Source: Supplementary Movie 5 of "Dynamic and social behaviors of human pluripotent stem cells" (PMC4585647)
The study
The authors film dissociated human pluripotent stem cells in culture for days without invasive sampling, track single cells (speed, distance travelled, divisions, area, distance to neighbours), and ask whether such measurements relate to cell survival, state and fate.

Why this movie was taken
It is the somatic-cell control. It shows human fibroblasts, not stem cells, seeded as single cells at a stated density of 1,500 cells/cm2; the paper's fibroblast analyses use the human BJ line, though the movie caption says only "human fibroblasts". No treatment or fluorescent marker is mentioned for this movie. It is a single grey-scale panel that looks like phase contrast, taken in a Nikon Biostation IM-Q incubator microscope (37 °C, 5% CO2). The printed clock runs from 0 to 2730 min (about 45.5 h), 10 min per frame. No scale bar is visible in the frames supplied, and the culture medium for these cells is not stated.

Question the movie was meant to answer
How do individual fibroblasts change shape, move, divide and survive after seeding, and does the position of neighbouring cells bear on what they do?

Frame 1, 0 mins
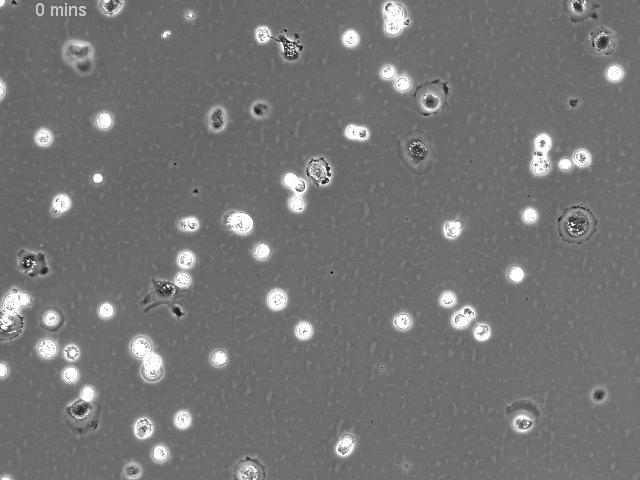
Human fibroblasts are anchorage-dependent connective-tissue cells, and here they have been freed from their neighbours and must rebuild their contact with a surface. In suspension, cortical actomyosin tension holds such a cell round. Once integrins bind matrix proteins on the dish, actin polymerisation pushes out a thin lamella, adhesions anchor it, and contraction against those adhesions eventually gives the cell a front, a rear and traction to crawl. Adhesion also supports survival and entry into division. The recording asks how each cell goes through this, and whether nearby cells alter its movement, division or survival.

At clock 0 the population is caught at mixed stages of attachment. Most cells are still compact and strongly refractile, so thick and barely spread. A minority have flattened into discs, with a granular centre surrounded by a thin, ruffled skirt, the usual sign of spreading in all directions before polarity is set. One cell beside two round ones already extends several protrusions, so attachment probably began before the clock started. Several cells touch in pairs or small clumps, so not all begin isolated; incomplete dissociation or settling together could explain this. Roundness alone cannot separate slow attachers from dying cells; whether they later spread will.

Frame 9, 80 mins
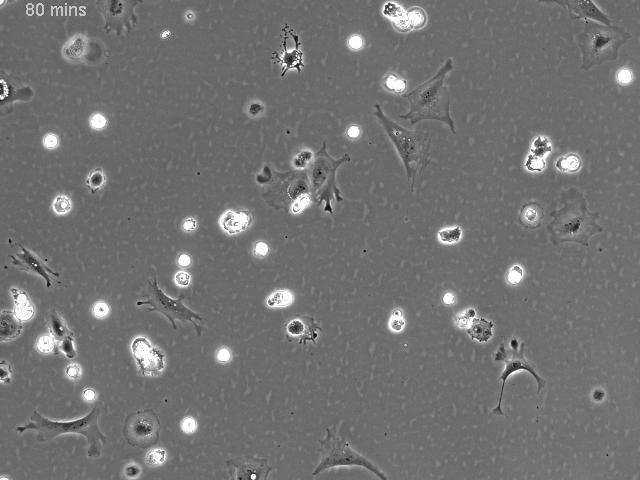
The fibroblasts that attached first are now breaking symmetry, turning from discs with lamella all round into cells with distinct ends within about 40 to 80 min. Actin assembly is probably becoming confined to certain edges while myosin pulls the others in against new adhesions. Two neighbouring discs have become angular, pointed cells, and a third cell has drawn its body toward its lamella, leaving a concave rear slung between long, thin tails that are presumably still anchored. The cell with several protrusions at clock 0 has lengthened along one axis; it also put out a long side process by 40 min and then largely withdrew it, so protrusions are tried and discarded.

Attachment is staggered: an isolated compact cell spread from about 30 min and is now angular, so some round cells were late attachers and close neighbours are not required. Others spread in contact within a small group. Many remain round, their fate unresolved.

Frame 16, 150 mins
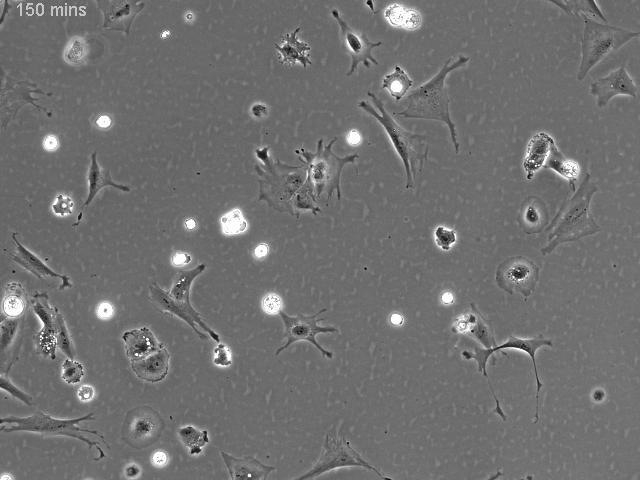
Attachment continues in a second wave, so many of the round cells were slow attachers rather than dying. Once adhesion takes hold, change is fast: an isolated compact fibroblast sends out projections by 100 min and is a slender, pointed cell by 120 min. Others take a different route. One flattens into a disc only at about 140 min, while another puts out several arms, and an older disc still has no axis. Polarity therefore does not require a long-lived disc stage; how evenly adhesions and actin-driven protrusion are distributed probably decides the route.

Neighbours do not block spreading. Two touching cells flatten together by 100 min and keep a sharp border, probably because each limits the other's lamella there. Another round cell spreads against an elongated neighbour. The long-tailed cell stretches sideways while its tails thin, consistent with ends still anchored under tension. A branched cell pulls in its arms, and several cells stay round, their viability unresolved.

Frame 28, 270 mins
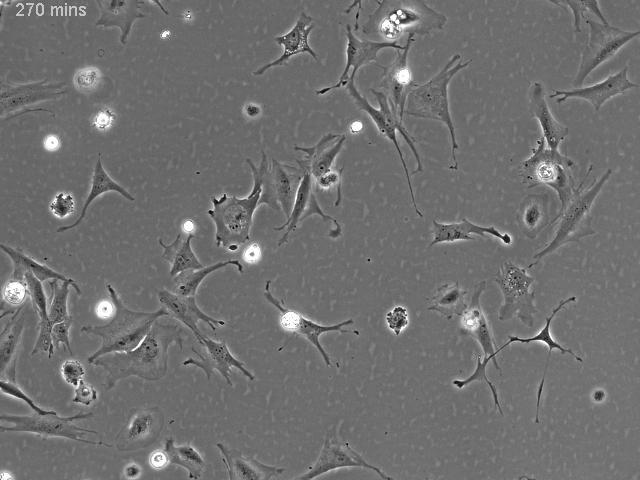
Most of the late-attaching fibroblasts now cross from rounded to spread, so delay again proves a poor sign of death. The transition is abrupt: one lobed, refractile cell stays compact for about an hour, turns spiky at 230 min and lies flat by 250 min. Probably cortical tension holds the cell round until enough adhesions engage, and then actin-driven protrusion spreads it quickly. An isolated cell elongates from about 210 min and now has a pointed end and a knobbed one, so polarity again needs no neighbour.

Contact seems to shape where cells extend. The touching pair enlarges together to about 230 min, then its members become angular and send arms outward, keeping their sharp border; the central cluster resolves into elongated cells lying side by side. Contact inhibition, known in fibroblasts, could suppress protrusion at shared edges, though crowding or chance alignment would look similar. Two more round cells roughen by 270 min, perhaps starting to attach, while others remain unchanged. No division is evident.

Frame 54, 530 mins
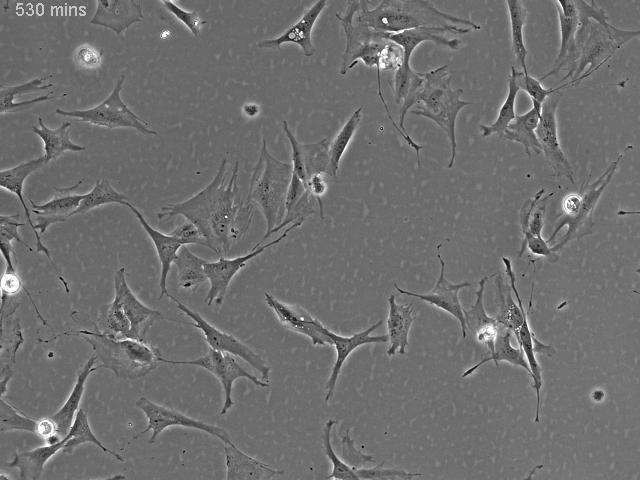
The population is moving from attaching to crawling: most remaining round fibroblasts spread, and spread ones elongate and shift position. One isolated round cell waits until after 440 min, roughens by 490 min and is angular by 530 min. Another, perched on a three-armed neighbour, roughens at about 440 min and then becomes a separate slender cell, so a spread cell's surface does not prevent eventual attachment. A few cells stay round, some on neighbours, with viability still unresolved.

The knob-ended cell shows the crawling cycle. Its body advances while a long tail stays behind at 360 to 440 min, then the tail shortens by 490 min and is largely gone by 530 min. Probably front traction outpaces release of rear adhesions, until myosin contraction and adhesion disassembly free the tail. A branched cell instead appears to leave a stranded tail piece by 310 min, perhaps torn off.

The bordered pair slides but stays adjacent, so contact does not make all neighbours separate. No division is evident.

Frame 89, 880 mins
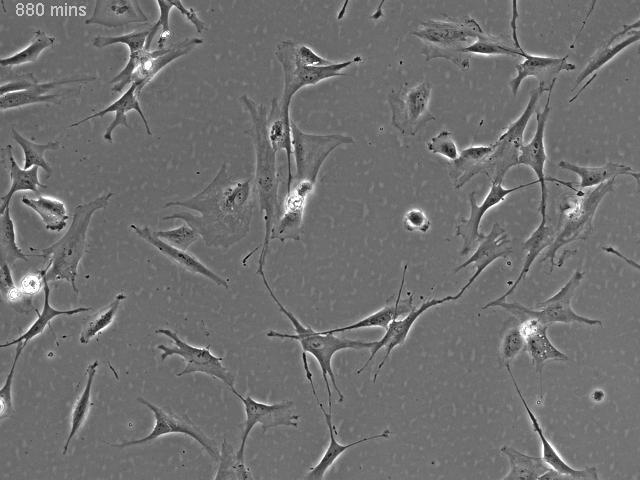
The fibroblasts now behave as a migrating population that repeatedly makes and breaks contacts. A long bridge between two cell groups holds until 700 min and is gone by 760 min, when a thick, refractile cell with a ruffled end lies in the gap. Released adhesion followed by contractile recoil and renewed actin-driven protrusion would explain this, though identities there are uncertain. Elsewhere, cells link end to end in a loose chain, so contact brings both lasting links and separation.

Neighbours also move weakly anchored cells: one isolated round cell stays put until spread cells reach it, then shifts with them from about 700 min, probably carried by them. Another long-round cell, perched on a neighbour, becomes irregular around 820 min; late spreading or deterioration could explain that.

An isolated cell that was triangular at 760 min and tailed at 820 min appears as the refractile sphere at 880 min. This could be mitotic rounding, but retraction or detachment remains possible until daughters appear.

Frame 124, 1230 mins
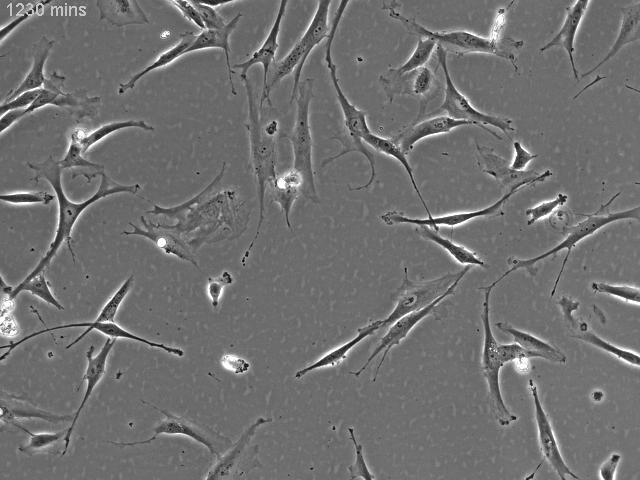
The fibroblasts now enter mitosis. At the left edge of the field a cell rounds by 940 min on a thin thread, is two-lobed at 970 min and has become two lengthening daughters by 1010 min. A refractile cell at the upper edge is two-lobed at 950 min, so it probably divides too. A free branched cell draws in from 1010 min, is a sphere by 1070 min, is cleaved by 1090 min and forms two flat daughters by 1130 min. Mitotic rounding presumably releases most adhesions, and daughters can regain traction within about 40 min. This free pair loses it again: by 1230 min its members lie apart and compact, one strongly refractile. The 880 min sphere instead re-extends as one cell by 890 min, so it had recoiled.

A small cell beside the broad flat cell may be dying. It pulls in from 1040 min, is a sphere by 1090 min and shrinks to about a third of its bright area by 1150 min, riding a spindle cell. No marker confirms death.

Contacts keep turning over: the end-to-end chain breaks by 1000 min and its central members align.

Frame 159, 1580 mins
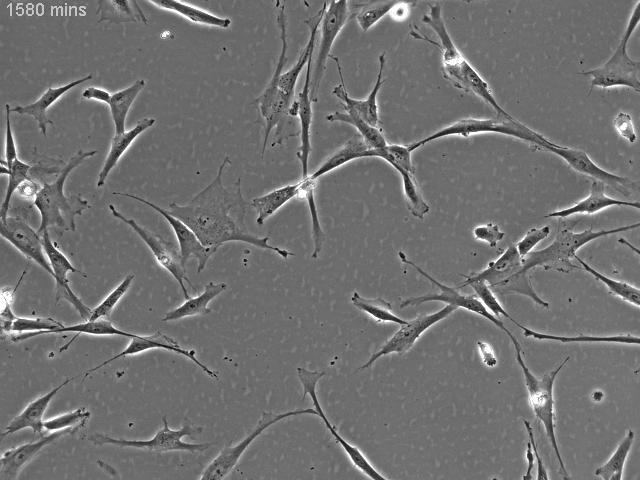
The fibroblasts are trading neighbours, and one that comes free of its contacts divides. Between the upper groups, a compact cell held by a thin strand is released between 1300 and 1310 min, is a smooth sphere until 1320 min and is two-lobed at 1330 min. By 1400 min two joined daughters fan lamellae in opposite directions. Mitotic rounding probably loosened its last contact.

In the left group, a spindle cell leaves its companions after 1350 min, contracts to a small triangle at 1400 min on a thin strand still joined to them, then loses that link. It settles along the edge of the broad, flat cell and lengthens there to 1580 min, so the neighbour's edge probably guides its elongation.

The two compact cells I take to be the earlier free daughters recover slowly: one sends out points around 1450 min and is a spindle by 1580 min, and the other apparently spreads after reaching an elongated cell's tip. Their viability is therefore supported, although their first spreading did not last.

The small sphere still rides its crawling carrier, which spreads normally beneath it. A sphere beside a cell at the upper edge at 1580 min remains ambiguous.

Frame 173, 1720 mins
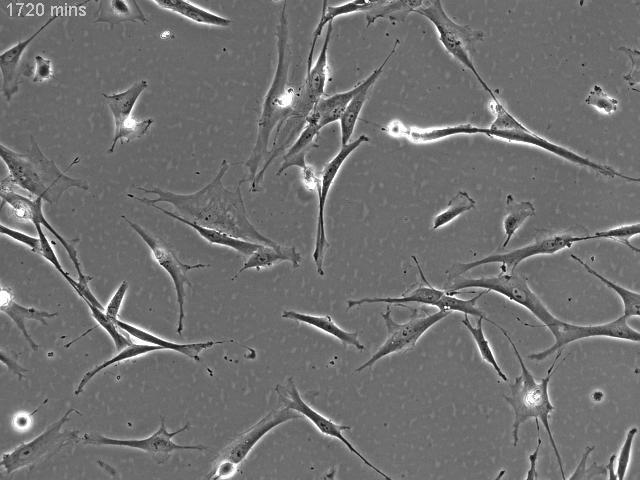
The fibroblasts round up for two different reasons, division and lost adhesion. At upper left, a spindle draws up beneath its neighbour and is a smooth sphere at 1670 to 1680 min; at 1690 min it is two bodies, and by 1720 min one has flattened while the other stays bright on top. The upper-edge sphere is two-lobed at 1600 min and flattens by 1640 min, so it probably divides as well, though the field edge hides the daughters.

Other cells go through release, recoil and re-spreading. In the central cluster, a ruffle-ended cell detaches between 1600 and 1630 min and appears compact. It spreads by 1670 min, lengthens by 1700 min with a thin tail touching the group below, then withdraws that tail by 1720 min. A spindle leaving another group is compact and irregular at 1640 to 1670 min and elongated again by 1720 min. Losing adhesion probably lets myosin contraction draw the body in before new protrusion rebuilds traction, so a compact refractile shape need not mean death or division.

The long central bridge also parts between 1700 and 1720 min; its thickened, refractile end still holds a fine thread, probably a retraction fibre. Meanwhile, the small triangular cell leaves its elongated neighbour and joins the broad flat cell's tip.

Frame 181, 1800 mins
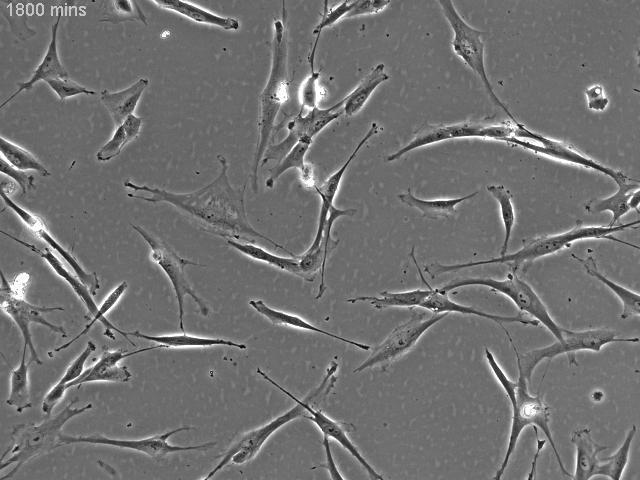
Fibroblasts regain adhesion here after division and after recoil alike. At upper left, the second daughter is still a bright sphere at 1740 min and flattens at 1750 min; by 1780 min three cells lie where there were two. The isolated sphere at lower left shows a second lobe at 1730 min and sends a process along the line of its tether to the nearby cluster by 1760 min; two small bodies with a border between them lie there at 1780 to 1790 min, so it probably divided. A sphere at the lower edge becomes two-lobed at 1740 to 1750 min and flattens by 1770 min, another likely division. Retraction fibres may guide this re-spreading, as reported in other cells (PMC7614879).

A neighbour is not essential for recovery: a free lozenge-shaped cell contracts by 1730 to 1750 min, then re-spreads alone into a long crescent by 1800 min. The recoiled bridge end collapses its bulb by 1750 min and becomes a smooth, tapered arc by 1800 min.

Contacts still turn over: the lower-left triangle opens after 1770 min, while the spindle under the broad flat cell slides along to meet the upright cell. One central-cluster cell becomes a refractile oval by 1790 to 1800 min; mitotic rounding or retraction could explain it.

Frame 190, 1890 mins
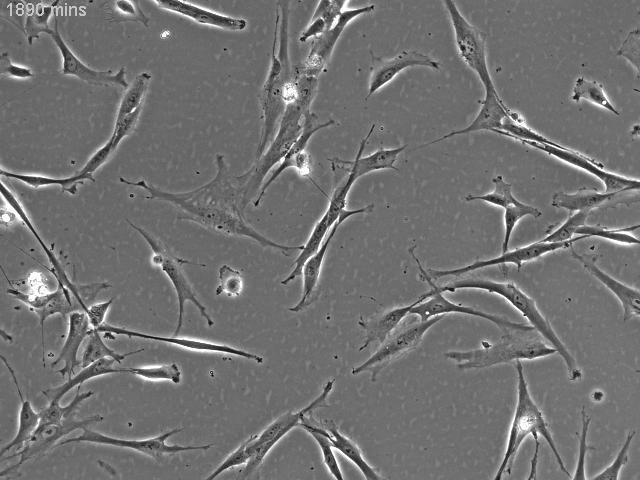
The fibroblasts keep collapsing and re-spreading as they exchange neighbours, and isolation does not prevent the collapse. The free tailed spindle in the central gap shortens sharply by 1820 min, is a compact, ruffled cell by 1830 min and is still a round body with a ruffled rim at 1890 min. Its trailing adhesion probably failed, letting myosin recoil the body faster than new adhesions could restore traction; no cleavage is visible.

The free crescent also contracts by 1840 min, but meets the small upright cell by 1860 min and spreads arms against it. The tapered arc cell leaves its partners by 1860 min, trailing a thread, and joins the central pair by 1880 min; that pair's V has closed into parallel alignment. At upper left, the three stacked cells stretch into a line, and their lower end meets a spindle's tip by 1880 to 1890 min.

The refractile oval flattens into the crowded cluster by about 1840 min without a clear daughter pair, so retraction now seems likelier than mitosis.

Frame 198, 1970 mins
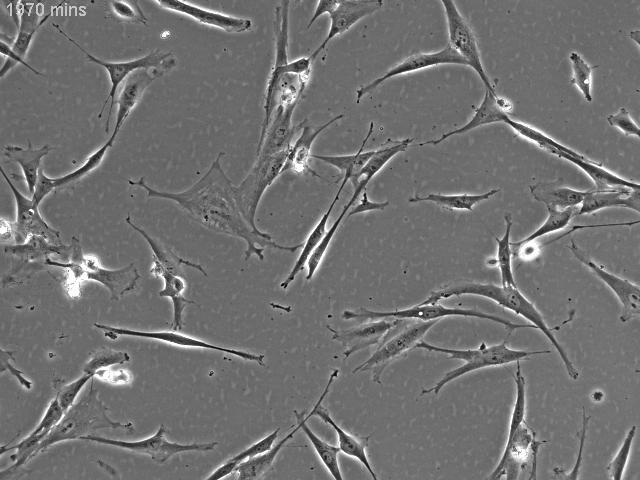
Fibroblasts that round up here stay on thin threads, and at least one looks mitotic. At lower left, a ruffle-fronted cell crawls out of the hub on a lengthening thread, becomes a smooth, refractile sphere by 1940 min, lies beside the cluster by 1950 min and is two-lobed at 1960 to 1970 min. Cleavage is the likeliest reading; the surviving tether was probably elastic and contractile, so once the front let go the rounding cell was reeled in.

The change elsewhere takes one frame: a spindle whose long tail crosses the small upright cell at 1960 min is a smooth sphere on a thread at 1970 min, and most of the tail is gone. Mitotic entry or recoil could do this. In the central pair, a foot at one tip at 1960 min appears to be left as a scrap, suggesting membrane can tear before adhesions release.

Contact does not guarantee spreading. The isolated ruffled cell reaches the spindle by 1920 to 1930 min, elongates, then rounds up on it. The arched cell near the upper right instead lengthens on meeting its neighbour, while the crescent parts from the upright cell and stays spread alone.

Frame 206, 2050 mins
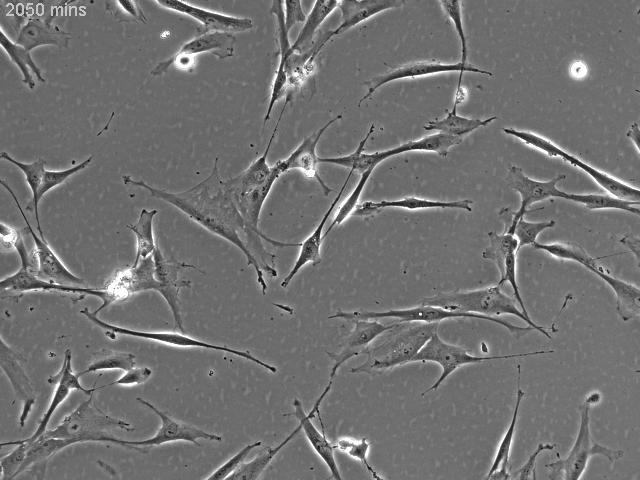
Several fibroblasts that rounded up prove to be dividing. The two-lobed body beside the lower-left cluster resolves by 2010 min into a dark oval and a finger-shaped cell, and the finger draws out on a thread by 2050 min. The tethered sphere by the upright cell is two-lobed at 1990 min, two bodies at 2000 min and two spread cells by 2030 min. These daughters regain traction within about 40 min, perhaps because threads and neighbours keep them anchored.

More cells follow. At upper left, a long thread breaks between 2020 and 2040 min, leaving a scrap, as its cell becomes a smooth sphere. A lower-central cell is a smooth sphere between two threads at 2020 to 2030 min and lobed by 2050 min. The isolated upper-right spindle is a smooth sphere by 2040 min, far from neighbours. Mitosis is likely in these, though daughters must confirm it.

Recoil alone also occurs: the free spindle near the central pair contracts at 1980 min but re-spreads against the pair by 2010 min. Links shift too: a central cell stretches to the three-way junction by 2000 min, and by 2040 min the junction cell has left the long diagonal cell and stays joined to the central chain.

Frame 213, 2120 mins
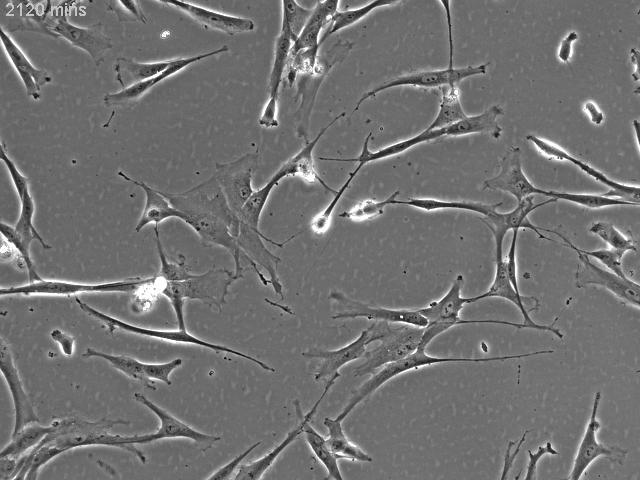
Four fibroblasts divide, or probably divide, almost together, alone or beside neighbours. The isolated upper-right sphere is two-lobed by 2070 min, as the actomyosin ring presumably cleaves it; the daughters draw apart with a thin strand between them at 2100 to 2110 min and lie separate and compact by 2120 min. Division therefore needs no touching neighbour. The upper-left sphere is two-lobed at 2060 min, and two small bodies beside the older cell at 2070 min lengthen into spindles by 2120 min. Near the central pair, a spindle becomes a smooth sphere at 2070 min and is two-lobed by 2090 min. The lower-central cell, lobed at 2050 min, shows two flattening bodies by 2090 to 2110 min, probably its daughters.

Adhesion turnover continues. The upright cell above the bright clump reaches the broad flat cell by 2100 min and shifts its body there, trailing a tether. The thread to the upper cluster is lost, and a lamella fans out near its former anchor. A central spindle loses its lower foothold between 2110 and 2120 min and draws up into a bulb on a thread; mitotic rounding or recoil could explain this.

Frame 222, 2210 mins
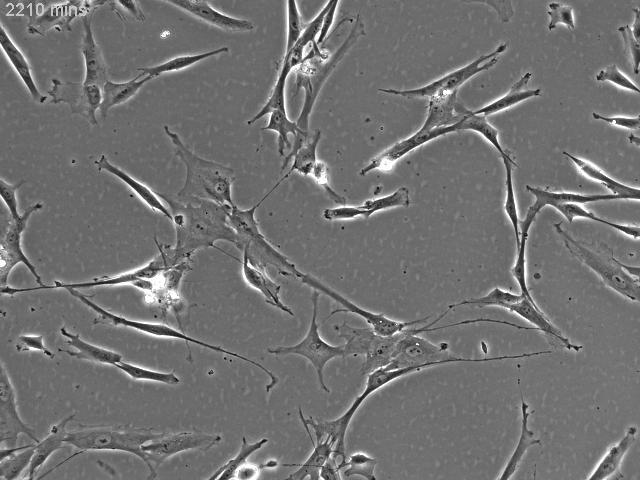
The new daughters regain adhesion at different speeds. The two isolated upper-right cells struggle: the upper one is an elongated spindle at 2160 to 2170 min, contracts again by 2190 min and is flat and angular at 2210 min, while the lower stays compact and ruffled to about 2190 min before lengthening. By contrast, the pair cleaved beside the long central spindle already lies as two slender cells by 2150 min, and they slide end to end by 2210 min. Retained adhesions or neighbours may help.

The central bulb is a whole cell, probably in mitosis: a smooth sphere at 2130 to 2140 min, two-lobed at 2160 min, and by 2180 min one part spreads on the chain cell while the other stays a bright sphere on it to 2200 min.

The groups also rewire. The long central spindle loses its partners by 2140 min, recoils to a thick curl by 2150 min and swings into line with the vertical chain by 2160 to 2180 min, its surviving adhesion acting as a pivot. A cell of the broad flat group extends an arm that meets a lower-central cell by 2200 min. The upright cell beside the bright clump loses its tie there, is a broad triangle at 2200 min and contracts to a narrow body by 2210 min.

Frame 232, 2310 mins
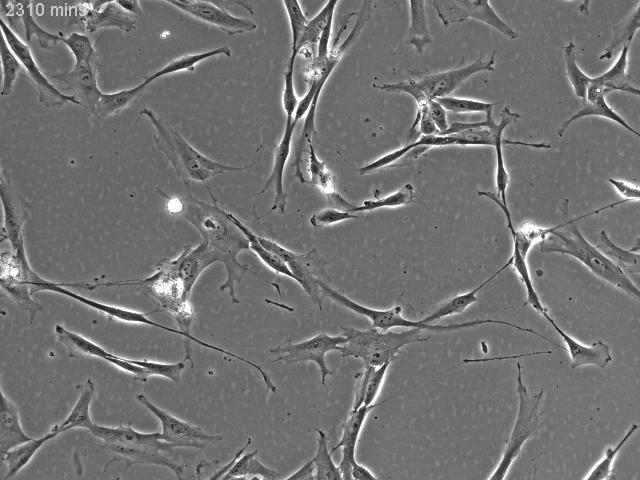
The fibroblasts are crawling away from rear adhesions that will not let go, and some tails appear to break before they release. The lower-central cell's long arm thins by 2290 min and lies as an isolated strand by 2310 min; the spindle beneath the broad flat group joins its neighbours, apparently leaving scraps too. Probably actomyosin tension tears membrane and cytoskeleton where adhesions stay fixed.

The spindle left of that group shortens by 2230 min, is an oval by 2260 min and a tethered sphere by 2280 min. It stays round to 2310 min, so either recoil or mitotic entry is possible, with no cleavage yet. The small compact cell at lower left instead reaches the neighbouring pair by 2240 min and elongates along it by 2280 min, probably using their edge as a guide.

Links also shift: a spindle leaves the vertical chain's lower end to bridge it to the central cluster, while a cell in that chain recoils into a bright body by 2290 min. The upper flat cell largely separates from its group.

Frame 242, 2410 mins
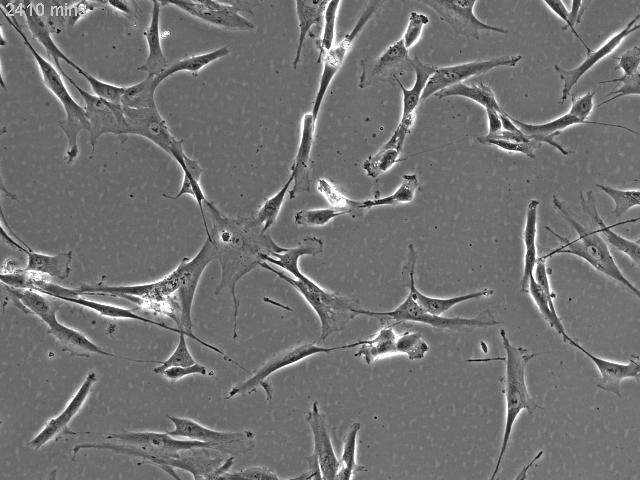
Three fibroblasts divide or probably divide in this interval. The tethered sphere elongates at 2330 min, is two-lobed at 2340 min, and by 2360 min has been replaced by a small triangular cell and a slender one, which are still spread at 2410 min. These daughters regain traction within about 20 to 30 min, perhaps because retained adhesions or nearby cells give them a foothold.

A member of the pair beside the broad flat cell rounds at 2330 to 2350 min and looks cleft at 2360 min, then branched and spindle cells spread there by 2410 min. A second division is likely, but overlap hides cell identities. The third is clear: the upper cell of the lower-central column thickens at 2330 min, parts from the cell below at 2350 min, is a smooth oval at 2360 min and holds two dark-centred lobes at 2370 min. By 2410 min its daughters lie against the group above as a lobed, refractile clump. Its lost contact was thus probably a result of mitotic rounding rather than of adhesion failure alone.

Contacts rewire again. The broad flat cell gains links to the upper-left group and the vertical chain, while the upper-right cluster splits by 2380 min and one part joins cells farther right.

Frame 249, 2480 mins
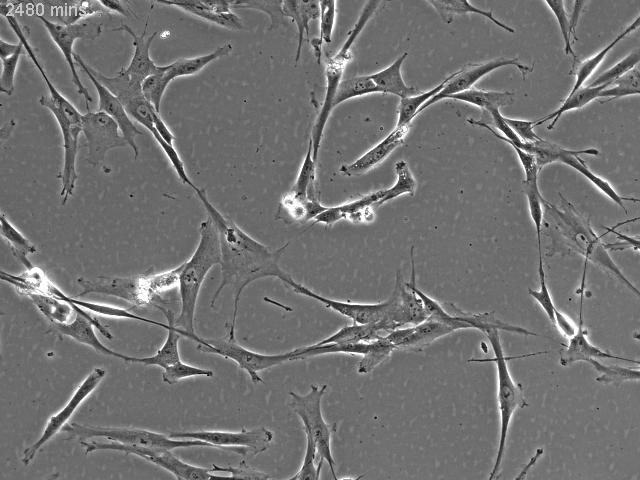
The bridge between the vertical chain and the broad flat cell fails, and its loss may reflect mitotic entry. The bridging spindle thickens until 2440 min; by 2460 min a smooth, refractile sphere sits at the chain's lower end, and it looks two-lobed at 2480 min. Cleavage is plausible, but daughters have not separated and the unresolved handover leaves identity uncertain. In the crowded left group, another cell rounds into a large body with a bright rim at 2480 min, which may also be mitotic entry.

The lobed clump in the lower-central column, which includes the recent daughters, regains adhesion: it flattens from 2430 min and is a set of spindles aligned with the group above by 2460 to 2480 min, about 90 to 110 min after cleavage. The spindle beside it fans out at the opposite end and meets the left group's long arm by 2470 min, probably because a new lamella gained traction there.

A branched cell touches the upper pair by 2440 min and appears to transfer to it, drawing a thread from the broad cell that is lost by 2480 min. The upper flat cell joins the vertical chain, and the right-hand column links to the upper-right cluster, so contacts shift rather than simply disappear.

